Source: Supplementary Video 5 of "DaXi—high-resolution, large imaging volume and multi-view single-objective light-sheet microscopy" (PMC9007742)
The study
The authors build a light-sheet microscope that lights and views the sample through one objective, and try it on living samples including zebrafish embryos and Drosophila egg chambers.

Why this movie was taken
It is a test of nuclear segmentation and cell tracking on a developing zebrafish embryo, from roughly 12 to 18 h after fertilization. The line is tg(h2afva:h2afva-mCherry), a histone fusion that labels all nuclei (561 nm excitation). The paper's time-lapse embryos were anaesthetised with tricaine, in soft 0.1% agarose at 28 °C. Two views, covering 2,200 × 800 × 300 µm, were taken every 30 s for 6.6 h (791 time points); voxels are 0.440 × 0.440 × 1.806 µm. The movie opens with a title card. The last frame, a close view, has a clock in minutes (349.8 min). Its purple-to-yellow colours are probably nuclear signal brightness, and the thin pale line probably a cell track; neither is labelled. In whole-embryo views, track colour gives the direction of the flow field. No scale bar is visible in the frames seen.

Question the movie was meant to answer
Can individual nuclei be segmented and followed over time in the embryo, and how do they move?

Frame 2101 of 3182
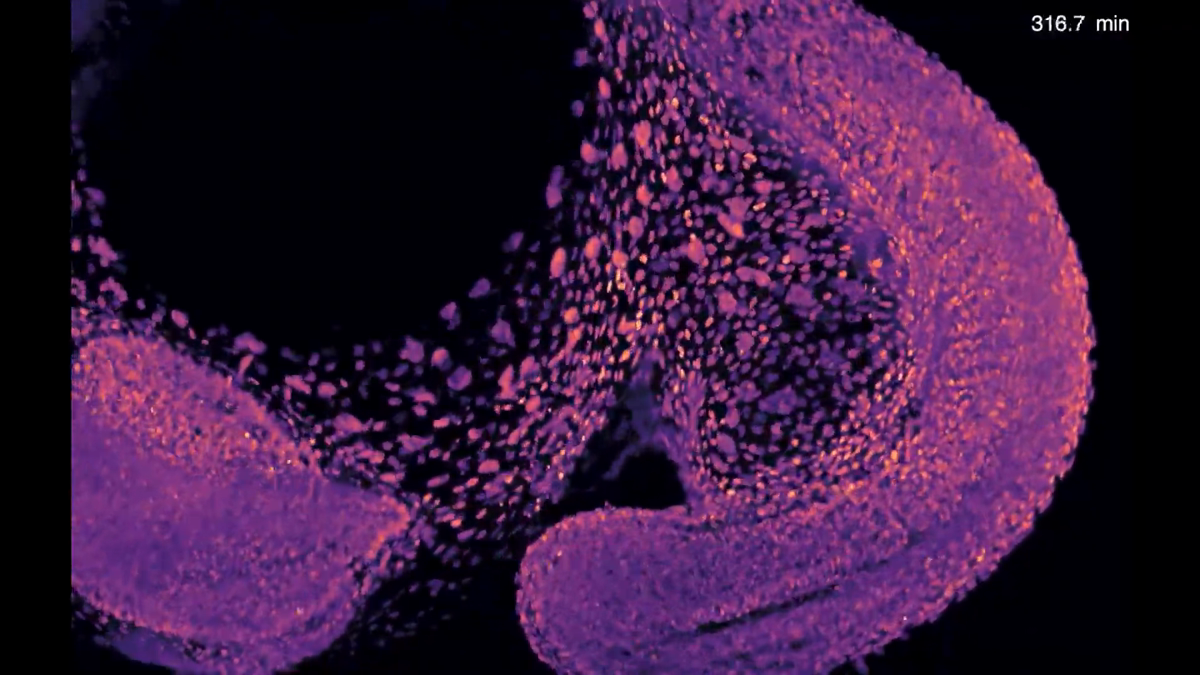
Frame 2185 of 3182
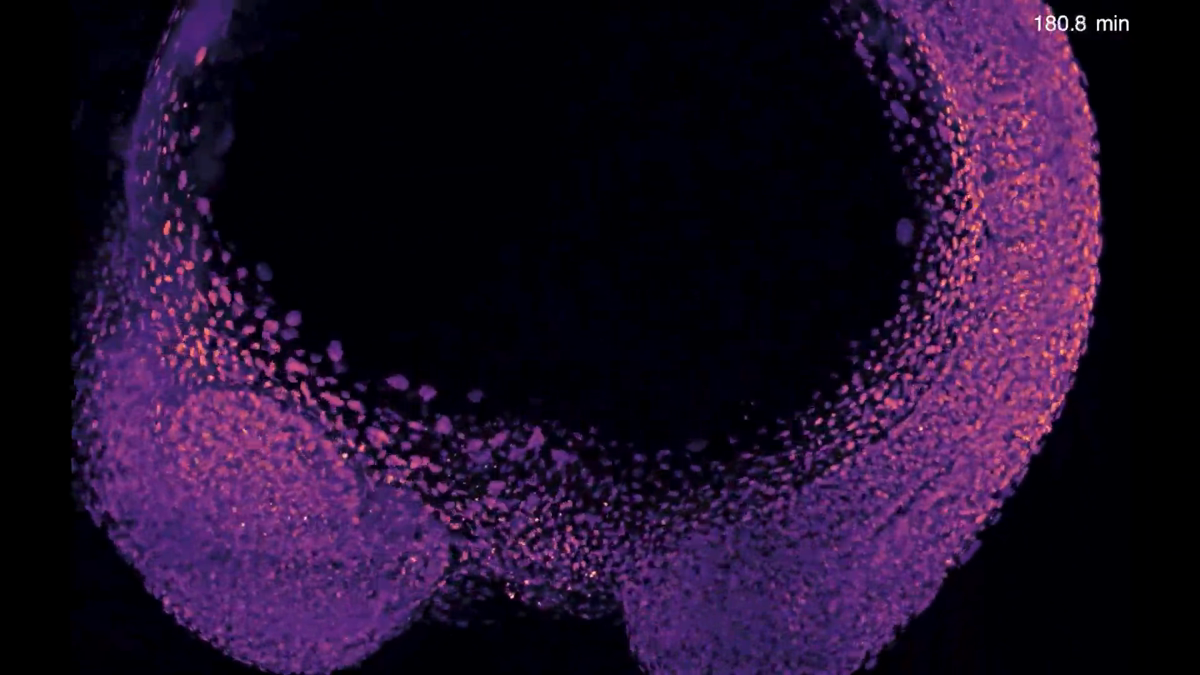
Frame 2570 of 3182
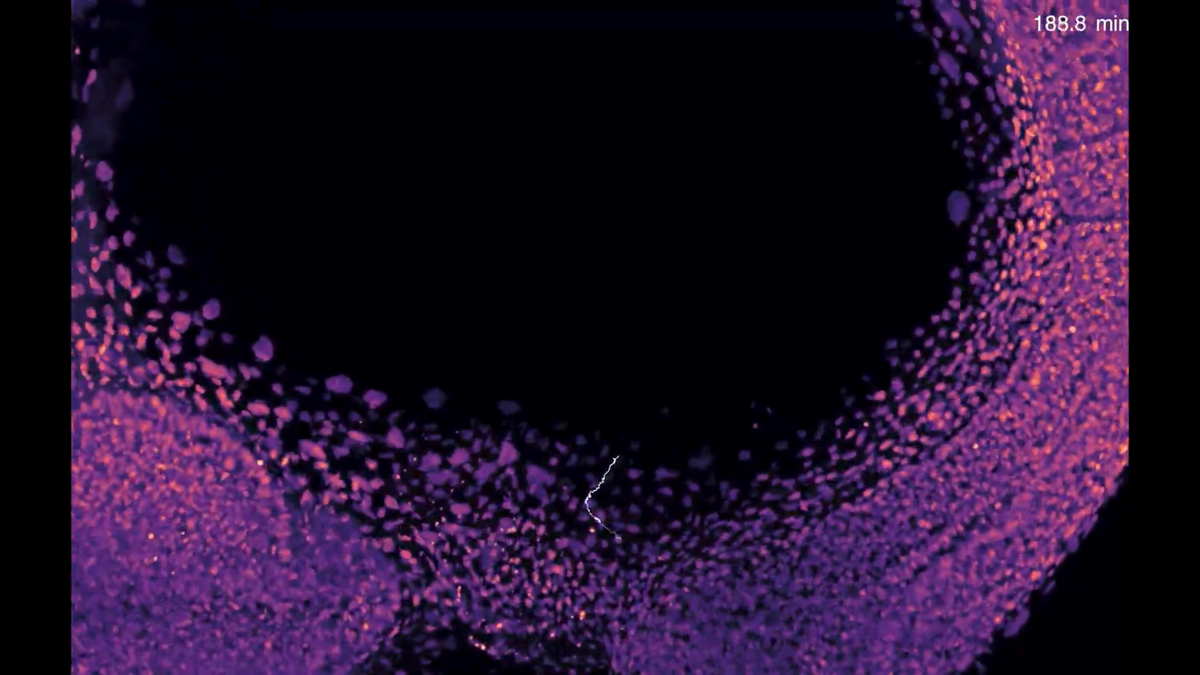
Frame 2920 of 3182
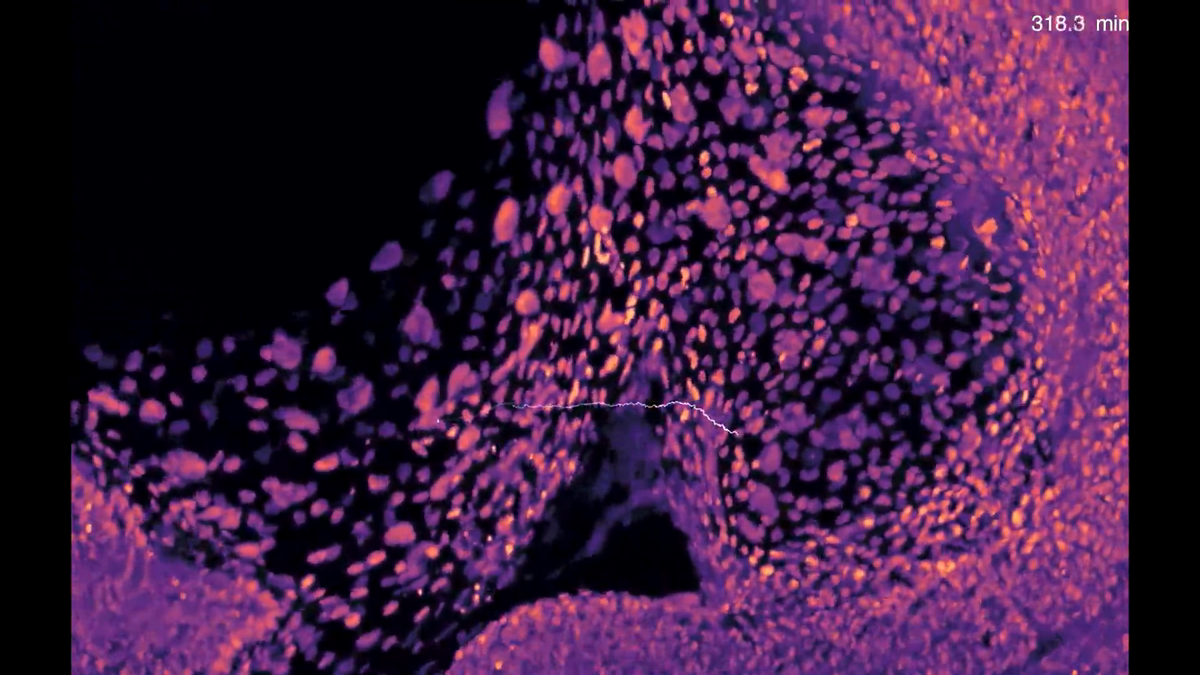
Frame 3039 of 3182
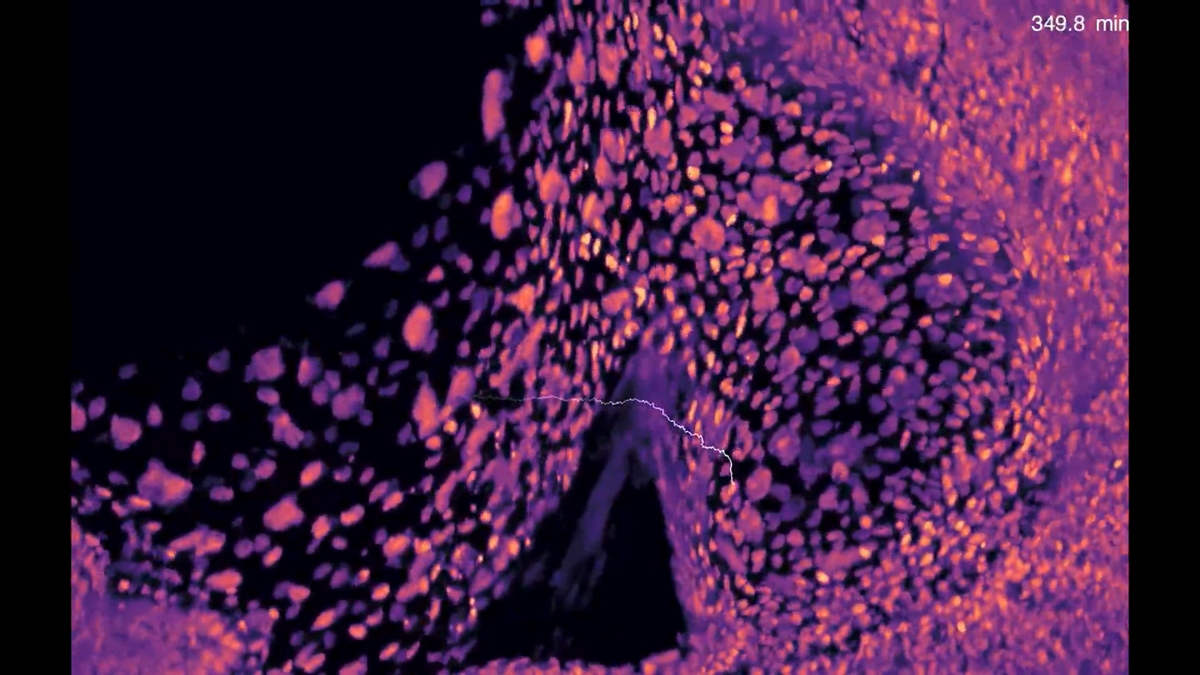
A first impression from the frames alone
Small surface nuclei and some large, probable syncytial nuclei elongate along the same band, well beyond the fold's open edge. Seen: between about 267 and 350 min small nuclei become slender and crowd into a stripe that continues far past the notch apex, and some large nuclei at the nearby yolk margin are also drawn out along it. Established: in zebrafish the yolk extension forms by constriction of the posterior yolk during segmentation stages. Inference: a stripe this long, involving both nuclear size classes, looks more like a band of constriction around the yolk acting on both surface ectoderm and the yolk syncytial layer than local stretching at a free edge. Foreshortening on the curved yolk could produce part of it.

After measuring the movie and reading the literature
Nuclei line up where fish yolk narrows
In one zebrafish embryo, small surface nuclei at the boundary between the yolk ball and the forming yolk extension look slimmer and line up along that boundary, but the movie cannot show how much of this is viewing angle or whether a contracting ring causes it.

First, what could not be tested: the proposed constriction needs nuclear shape in 3D and images or cuts of myosin and membranes. The movie offers neither, and a second camera view did not confirm a band-specific elongation.

During segmentation stages the zebrafish yolk changes from a sphere to a ball with a posterior extension, and the lifting tail leaves a notch. In this one embryo, small surface nuclei beyond the notch do form an aligned stripe in projection: about 74 of 84 segmented nuclei per frame lie within 30 degrees of it at the end, more than 300 pixels beyond the apex. Aspect ratio in the band is 1.59 at 267 minutes and 1.7-1.8 later; the neighbouring extension stays at 1.41-1.47. On the opposite side of the yolk it stays near 1.5. Because alignment does not fade away from the apex, stretching at the fold's edge alone does not explain it.

Several measurements go against a simple reading. Nuclei at the yolk limb were already tangentially aligned at 140-255 minutes, as a steep surface seen edge-on would produce. Relative to the extension, band nuclei are narrower (8.5 against 9.5 pixels) and denser (1.77 against 1.33 per 1000 square pixels), which tilt also gives; only a borderline longer major axis (16.1 against 15.0, p=0.05) suggests real lengthening. Projected flow is mostly shear, without consistent narrowing across the band or stretching along it. The last frames are frozen, so late pooled counts hold few independent times.

The large, probable syncytial nuclei do not support a two-layer effect. At the limb in the band sector 3 of 5 late tracks exceed all 11 limb tracks elsewhere, but 11 tracks inside the band (1.57) do not differ clearly from 21 in the extension (1.50) and are less aligned.

My reading is partial alignment of the surface sheet along the crease, exaggerated by tilt. Foreshortening as the main cause is the strongest rival; a constricting ring is possible but untested. None of three other movies allowed a fair repeat.

The parts of the source paper read use this movie only to demonstrate tracking; Figures 3 and 4 were opened, while Figure 5 and the supplementary figure pages were not. The nearest paper opened links the yolk extension to the syncytial layer and cites cells accumulating at the extension. What is left as new is only the projected alignment of small nuclei, and unopened specialist papers may already describe it.

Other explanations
1. Mostly foreshortening of a steep or steepening surface: about 30%. For: tangential elongation around the yolk limb already at about 150 and 255 min, AR 1.7-2.3 and order 0.7-0.8 in some sectors, and on the band side at 140-200 min; narrower minor axis with higher density is what tilt gives; tilted view gives band nuclei AR 1.4-1.5, order 0.1-0.3 and horizontal/vertical extent near 1. Against: axial blur in that view biases nuclei vertical and would hide elongation along the band; horizontal extent in parts of the band (14-15.6 px) exceeds ball (about 12) and extension (10-11), though vertical extent is large there too.
2. Constriction acting on both surface layer and yolk syncytial layer (first reader): about 15%. For: stripe length, elongated limb nuclei in the band sector (3 of 5 tracks). Against: 11 large nuclei inside the band are not distinguishable from 21 in the extension; no consistent convergence across the band, exx +11.6, -5.3, +4.7, -3.0% per 30 min; early large limb nuclei also show no elongation (1.33, 6 tracks).
3. Stretch only at the fold's free edge: about 5%; AR does not fall with distance from the apex.
4. Segmentation or camera zoom as sole cause: unlikely, since neighbouring regions measured the same way differ, but both affect absolute lengths.

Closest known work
Nearest opened: PMC2198918: Rbp4 in the yolk syncytial layer is needed for yolk extension; it calls the mechanism unknown and cites Lyman Gingerich 2006 for cells migrating between yolk and enveloping layer and accumulating at the extension. Same: structure, stage, the two layers. Left as new: projected shape and alignment of small nuclei along the ball/extension boundary. PMC5773182 (opened): epidermal cell movement and posterior body extension at tailbud eversion; not the yolk boundary. PMC8481280 (abstract, a check, not opened): nuclear strain maps in gastrulation, earlier stage. PMC12912265 (abstract, checks, not opened): circumferential contractile band in epiboly, earlier stage. Lyman Gingerich 2006 and, from memory, Virta & Cooper on yolk-extension mechanics were not found in the open collection and may already describe this.

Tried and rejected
First large-nucleus threshold admitted clusters of small nuclei; replaced by a stricter filter and tracking. Dense optical flow gave no output; replaced by window velocimetry. The ring mask at about 345 min took in the background, so only the 255 and 150 min rings are used. Frames from about 3007 are frozen, so pooled counts from them are not independent. A crop script failed and was redone. Video 3 segmentation is too sparse to serve as a negative.

